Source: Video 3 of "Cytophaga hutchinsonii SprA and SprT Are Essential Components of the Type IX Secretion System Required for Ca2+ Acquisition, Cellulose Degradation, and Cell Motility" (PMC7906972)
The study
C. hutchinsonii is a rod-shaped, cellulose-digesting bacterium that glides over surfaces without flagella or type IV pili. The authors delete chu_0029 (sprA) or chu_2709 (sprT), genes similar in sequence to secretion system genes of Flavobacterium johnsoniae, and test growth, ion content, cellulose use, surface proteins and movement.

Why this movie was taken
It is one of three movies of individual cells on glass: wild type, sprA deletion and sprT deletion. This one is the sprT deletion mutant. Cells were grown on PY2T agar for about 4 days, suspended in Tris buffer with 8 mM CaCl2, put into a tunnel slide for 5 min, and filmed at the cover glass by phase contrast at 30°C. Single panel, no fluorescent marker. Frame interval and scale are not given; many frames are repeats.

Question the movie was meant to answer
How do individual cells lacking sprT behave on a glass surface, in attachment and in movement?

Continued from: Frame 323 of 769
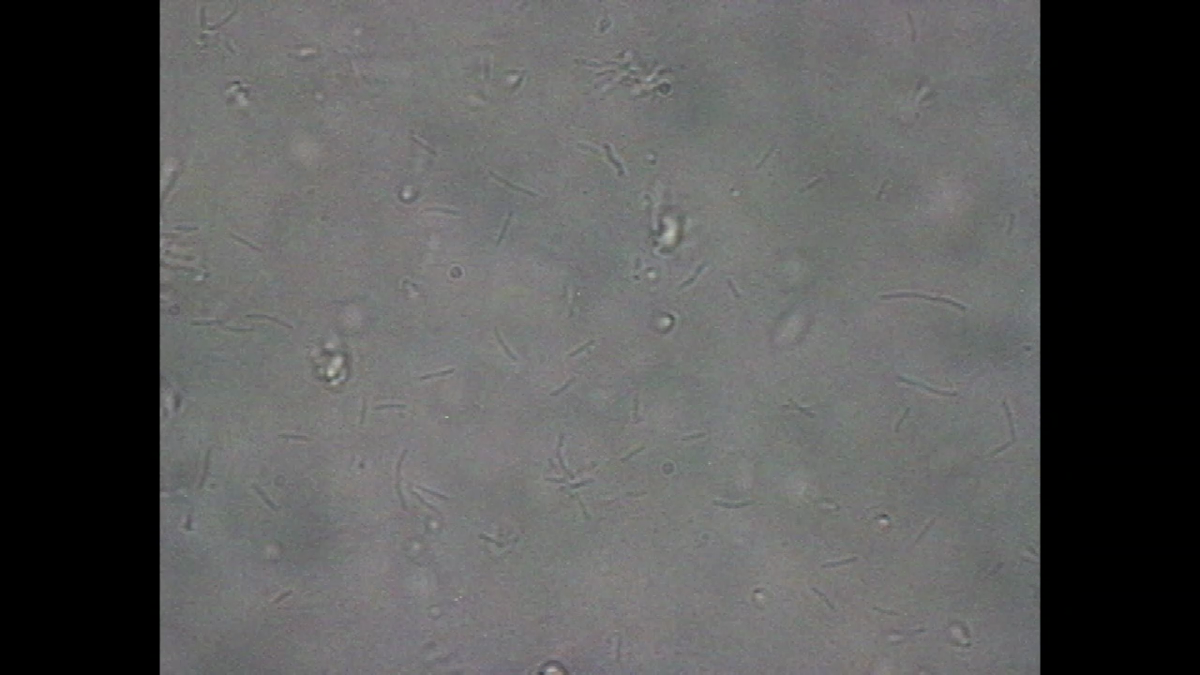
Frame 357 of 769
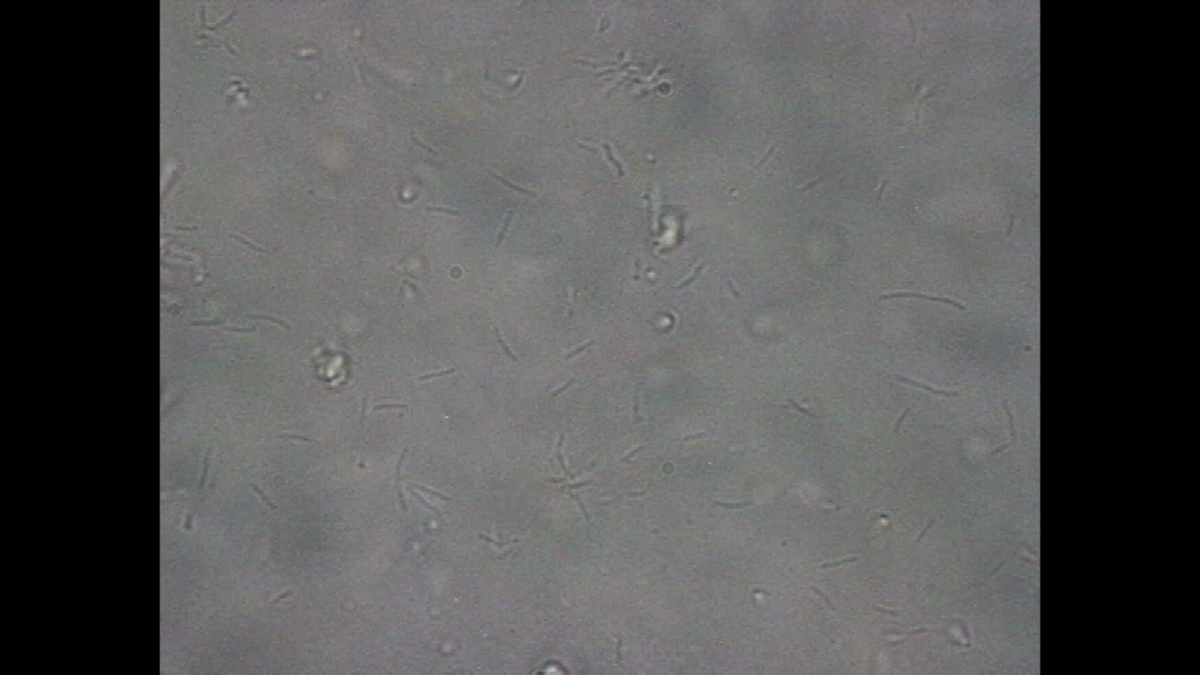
The *sprT* mutant cells on the glass still neither glide nor let go in any clear case, while a neighbour in the liquid both turns and drifts. The blurred, elongated body left of the upper long curved cell becomes rounder early in the interval, then shifts gradually away from that cell by less than a short rod's length. Its return to a round outline favours the tumbling suspended cell proposed earlier over a second body arriving, although defocus also affects its shape. Diffusion or weak flow is enough to move it, and the attached rods nearby keep their sites and angles.

Another suspended body comes down toward the glass. The pale, long body above the small wedge left of centre shortens and moves closer to it, and by the end a rounder, still blurred body lies beside the wedge. At the left edge, the newly arrived cell now appears as a slanted rod. Cells are therefore still reaching the surface, where the resident rods stay put.

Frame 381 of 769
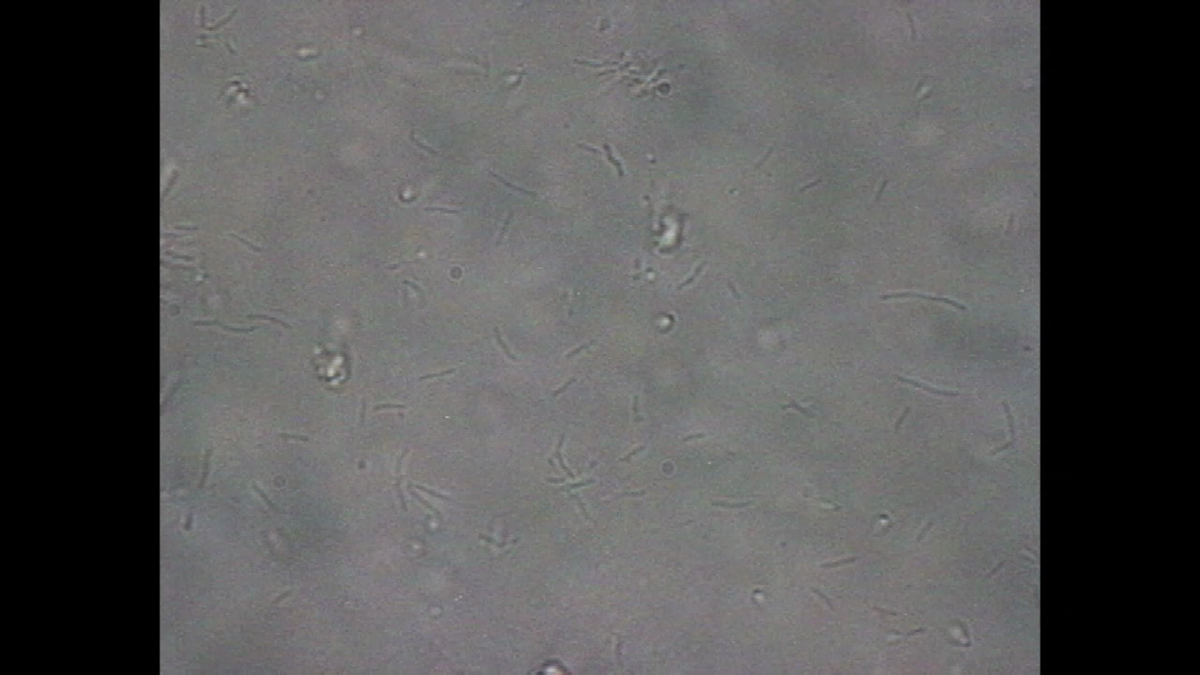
A suspended *sprT* mutant cell appears to land on the glass. The blurred body beside the small wedge left of centre sharpens into a compact bright spot, with a short dark rod segment just beyond it, at a site where neither was present before. Spot and segment then stay where they are, so this is probably one cell lying partly on the glass with one end raised, or a rod attached together with a round body. A newcomer that stops at once suggests that these cells can still take hold without SprT.

Resident cells do not respond: single rods, the long curved cells, the bent pair near the right edge and the crossed group keep their sites and angles. The slender upper-left cell is almost lost from focus during the interval and only faintly visible at its end.

The suspended body left of the upper long cell swells into a blurred disc, turns slanted and elongated, then looks round again, as a tumbling free cell would. Neither the newcomer nor any resident starts to travel, so poor contact alone probably does not explain the lack of gliding.

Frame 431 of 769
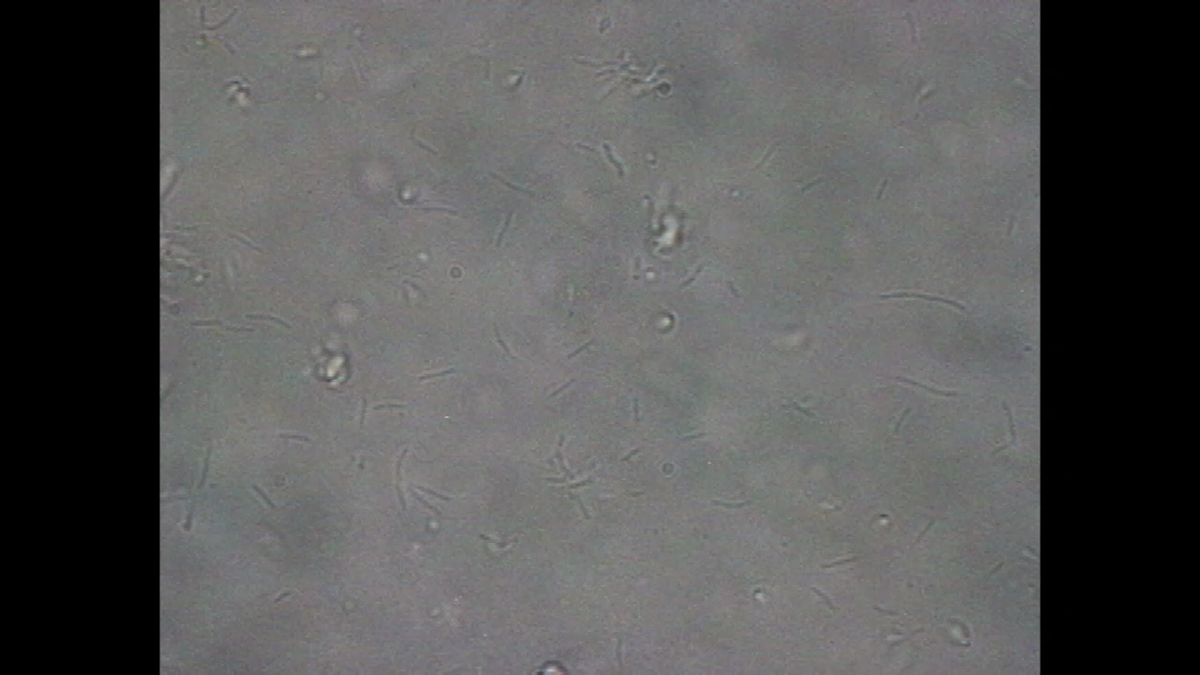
The newly landed *sprT* mutant cell left of centre stays where it came down. Its bright spot keeps its place, and the dark segment beside it remains at the same site but faint, with only an intermittent link between the two. If spot and segment are one cell, its far end probably rests on the glass while the middle and near end are still raised. It does not glide, although it has touched down only recently.

Resident cells still hold the glass: single rods, the long curved cells, the crossed group and the star-shaped clusters keep their sites and angles. The slender upper-left cell has partly come back at its old site. At the left edge, the other newcomer swings between slanted and nearly upright and partly leaves view, so it is held loosely or not at all.

The suspended body left of the upper long curved cell changes from round to elongated and turns through several angles, continuing to tumble. Grip differs between cells while propulsion stays absent.

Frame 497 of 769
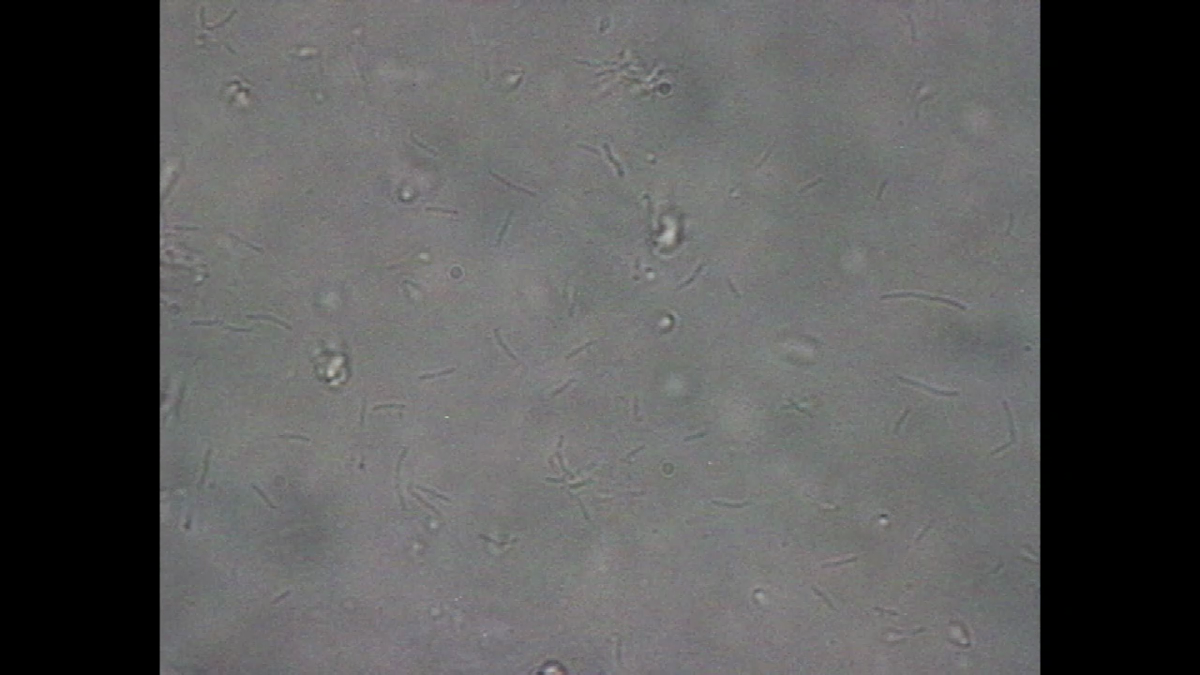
The landed *sprT* mutant cell left of centre settles flatter on the glass. Its dark segment darkens and grows toward the bright spot until it forms a longer rod, while its far end and the spot stay put. This is lengthening in view and not travel: a glider would carry both ends along. The cell has probably laid more of its length against the glass, as spreading contact would produce.

The long curved cells, the bent pair near the right edge, the central star-shaped cluster, the crossed group and most single rods keep their sites and angles. The slender upper-left cell sharpens briefly and then fades again.

In the liquid, the suspended body left of the upper long cell goes from elongated to round and back to elongated, and another blurred disc appears nearby. At the left edge, two nearly upright, blurred bodies now stand side by side. Cells thus keep arriving and some take hold, without a working gliding motor showing in any of them.

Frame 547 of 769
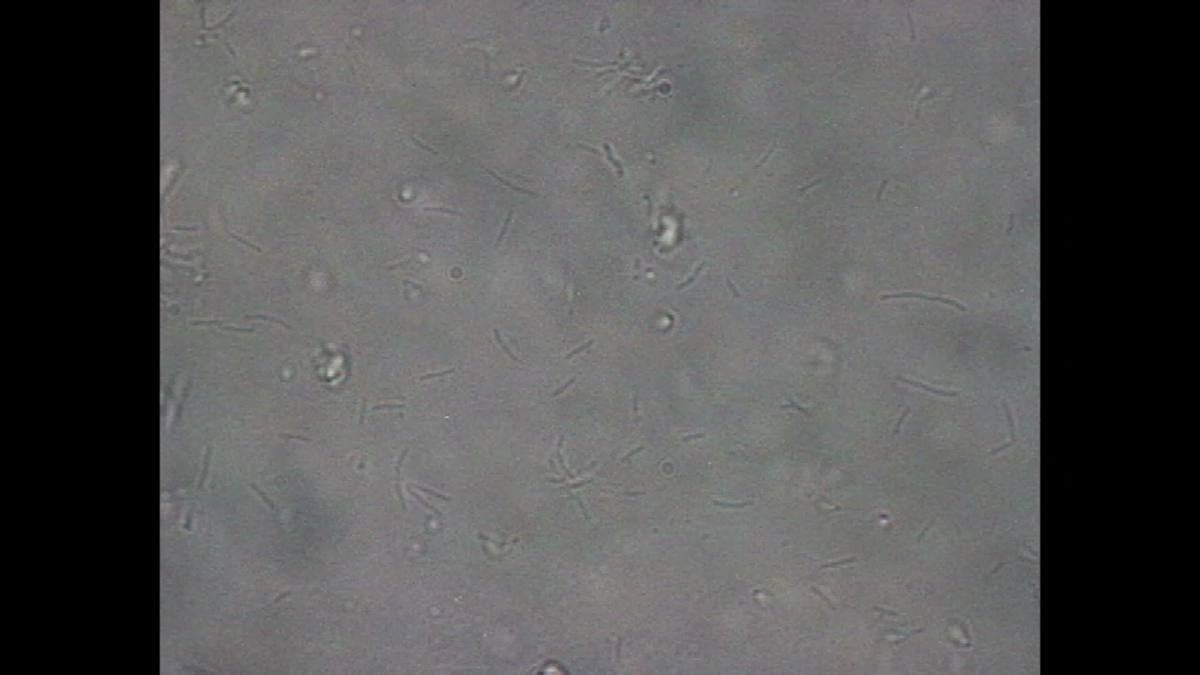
The *sprT* mutant cells remain attached without gliding. The long curved cells, the bent pair near the right edge, the crossed group, the star-shaped clusters and the short rods around the centre keep their sites and angles, so the interval mainly adds persistence. The cell that landed left of centre also stays, its dark rod now running almost to its bright spot.

The weakly held cells still move only in place. The slender upper-left cell is hard to find again; its earlier returns make tilting likelier than release, but this frame cannot settle that. The two upright bodies at the left edge sway slightly and stay side by side.

In the liquid, the body left of the upper long cell rounds up from an elongated outline and then blurs, while the pale disc nearer the centre fades away. Free bodies thus leave focus or turn beside rods that stay put, which again points to adhesion without productive propulsion.

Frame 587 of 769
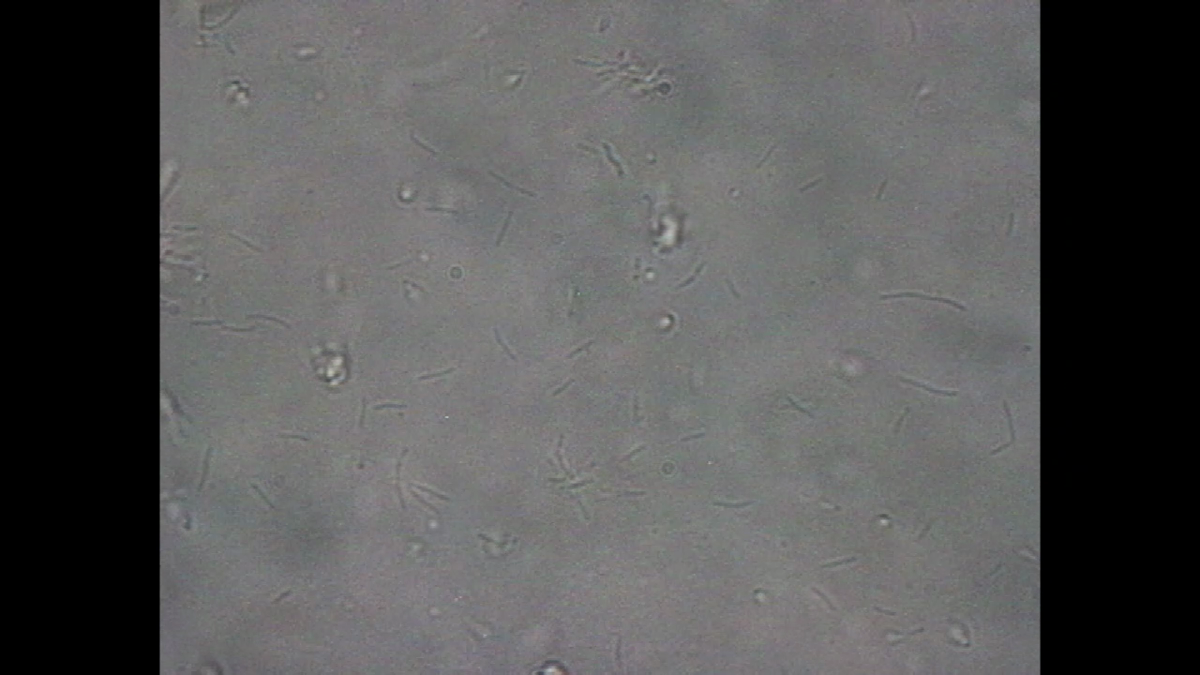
The *sprT* mutant cells still hold the glass without gliding. The long curved cells, the bent pair near the right edge, the crossed group, the central star-shaped cluster and most short rods keep their sites and angles, and so does the cell that landed left of centre.

At the left edge, the blurred upright pair gives way to a shape slanted the other way at nearly the same place. This is probably a loosely held cell swinging about its contact, although a free cell replacing it is possible. A single reorientation without travel does not show a motor-driven spin. The slender upper-left cell fades until it can hardly be traced.

In the liquid, a pale body left of the lower long curved cell blurs, then a compact bright disc appears nearly a short rod's length closer to that cell, probably the same body drifting and changing height. The long cell beside it does not shift, so it remains firmly attached but without visible propulsion.

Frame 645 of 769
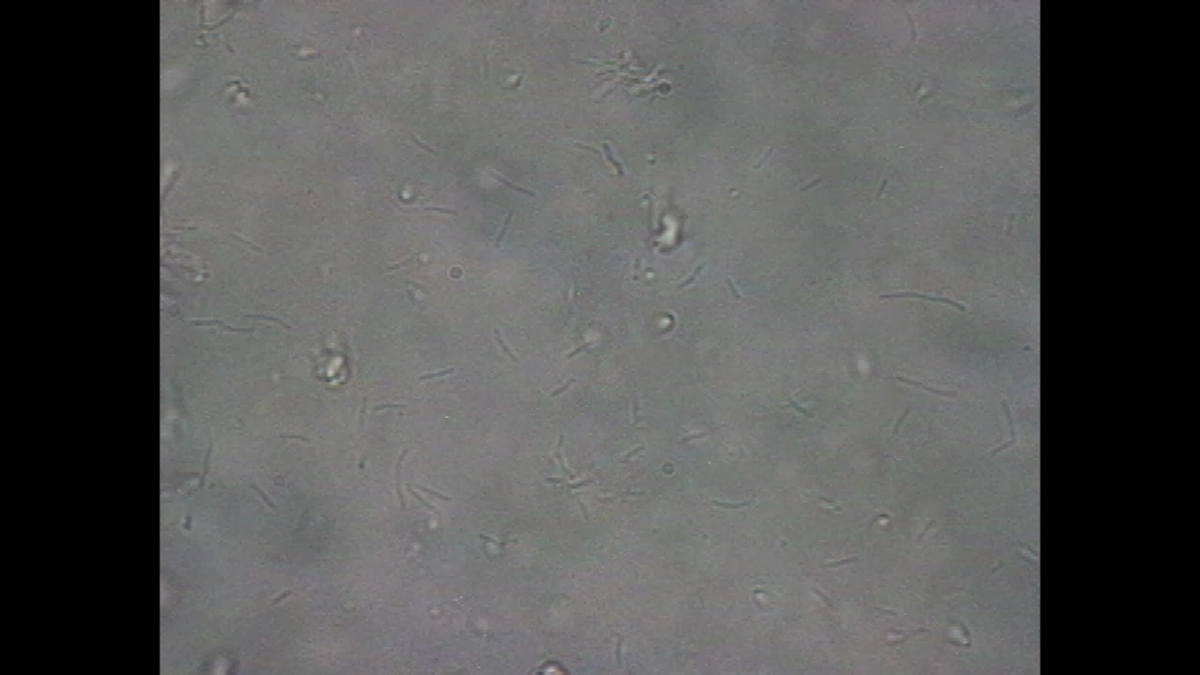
The *sprT* mutant cells still hold the glass without gliding, even where bodies in the liquid pass close by. Late in the interval a pale, out-of-focus body comes into view over a short rod near the centre, above the star-shaped cluster, and ends over its upper end. The rod keeps its place and angle, so this is probably a free cell or particle passing above it, and nothing suggests that it pushes or displaces the rod. The pale body left of the lower long curved cell also shifts slightly closer while that cell stays put.

At the left edge, the slanted shape swings back toward upright and blurs. It has stayed near that spot while changing angle, which fits a cell held loosely near one end, although a free cell hovering there could look similar. The slender upper-left cell stays almost invisible, so its release is now harder to exclude.

Attachment of the other cells thus persists late into the movie without visible propulsion, although a lack of secreted adhesins remains an inference.

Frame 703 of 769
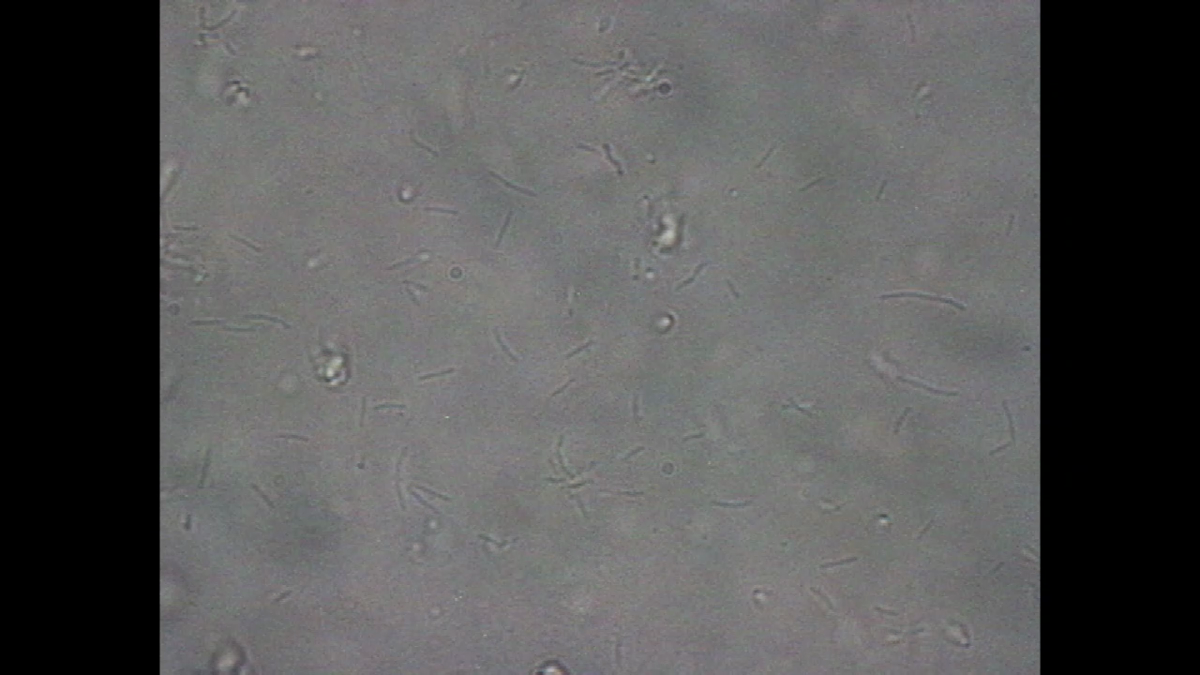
The *sprT* mutant cells still hold the glass without gliding, although a body from the liquid now comes right up to one of them. The pale disc left of the lower long curved cell drifts closer, lengthens, and ends as a blurred, slanted body at that cell's near end. It is probably a suspended cell turning lengthwise as it approaches. Whether it touches the long cell or lies above it is unclear, and the long cell keeps its place and angle.

Another pale body lingers over a short rod right of the central star-shaped cluster, then moves off, leaving the rod where it was. The pale body above the slanted rod left of the upper centre also clears, and that rod looks longer without shifting, so overlying bodies can mimic a change in cell length.

Free bodies thus come and go while attached cells stay, with no directed travel to suggest a working gliding motor. The crossed group right of centre keeps its X.

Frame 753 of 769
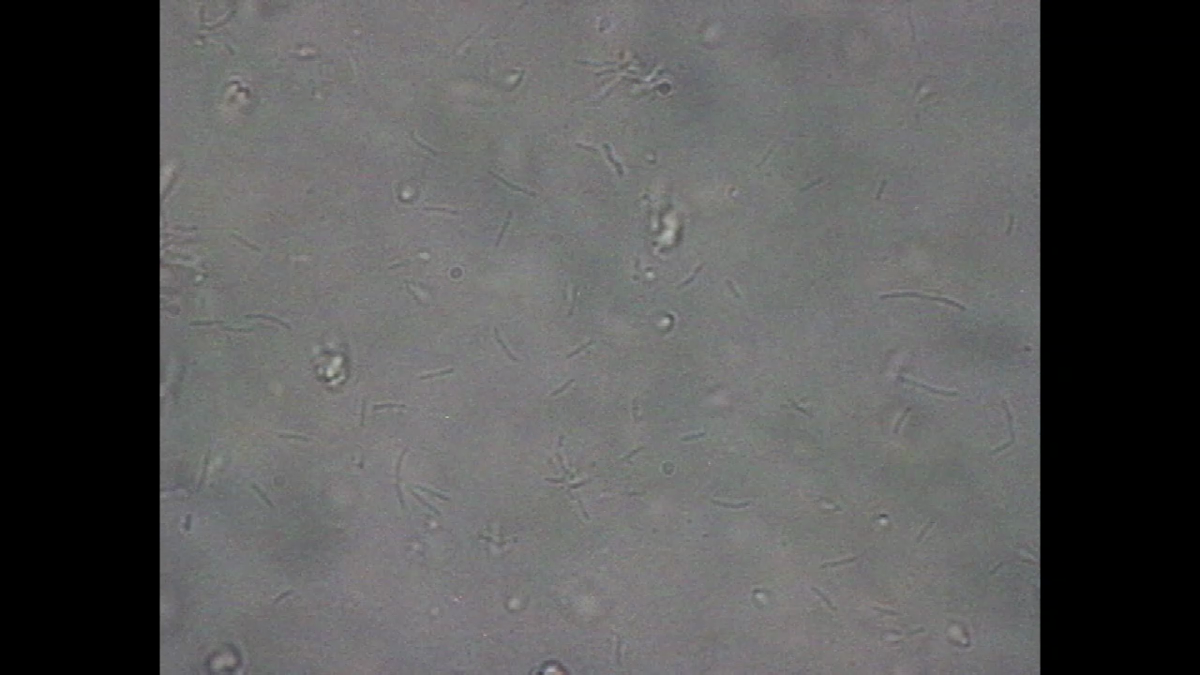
The *sprT* mutant cells are still attached without gliding near the movie's end, and the body that reached the lower long curved cell now lingers there. It swings from slanted to nearly upright, fades, sharpens again as an upright rod and then blurs, all beside the same end of that cell. This favours a suspended cell that has become loosely caught on the glass or on its neighbour, although slow diffusion above them could look similar. The long cell keeps its place and angle, so the newcomer neither drags it nor starts to travel.

The pale body right of the central star-shaped cluster changes from elongated to round and drifts off, leaving the short rod beside it in place.

Across the movie, lasting attachment without visible propulsion fits a mutant that can still bind glass but cannot turn motor force into gliding. Many wild-type rods do travel on glass in the companion movie, so the loss goes with the mutation. Whether missing surface adhesins are the cause needs surface-protein tests.

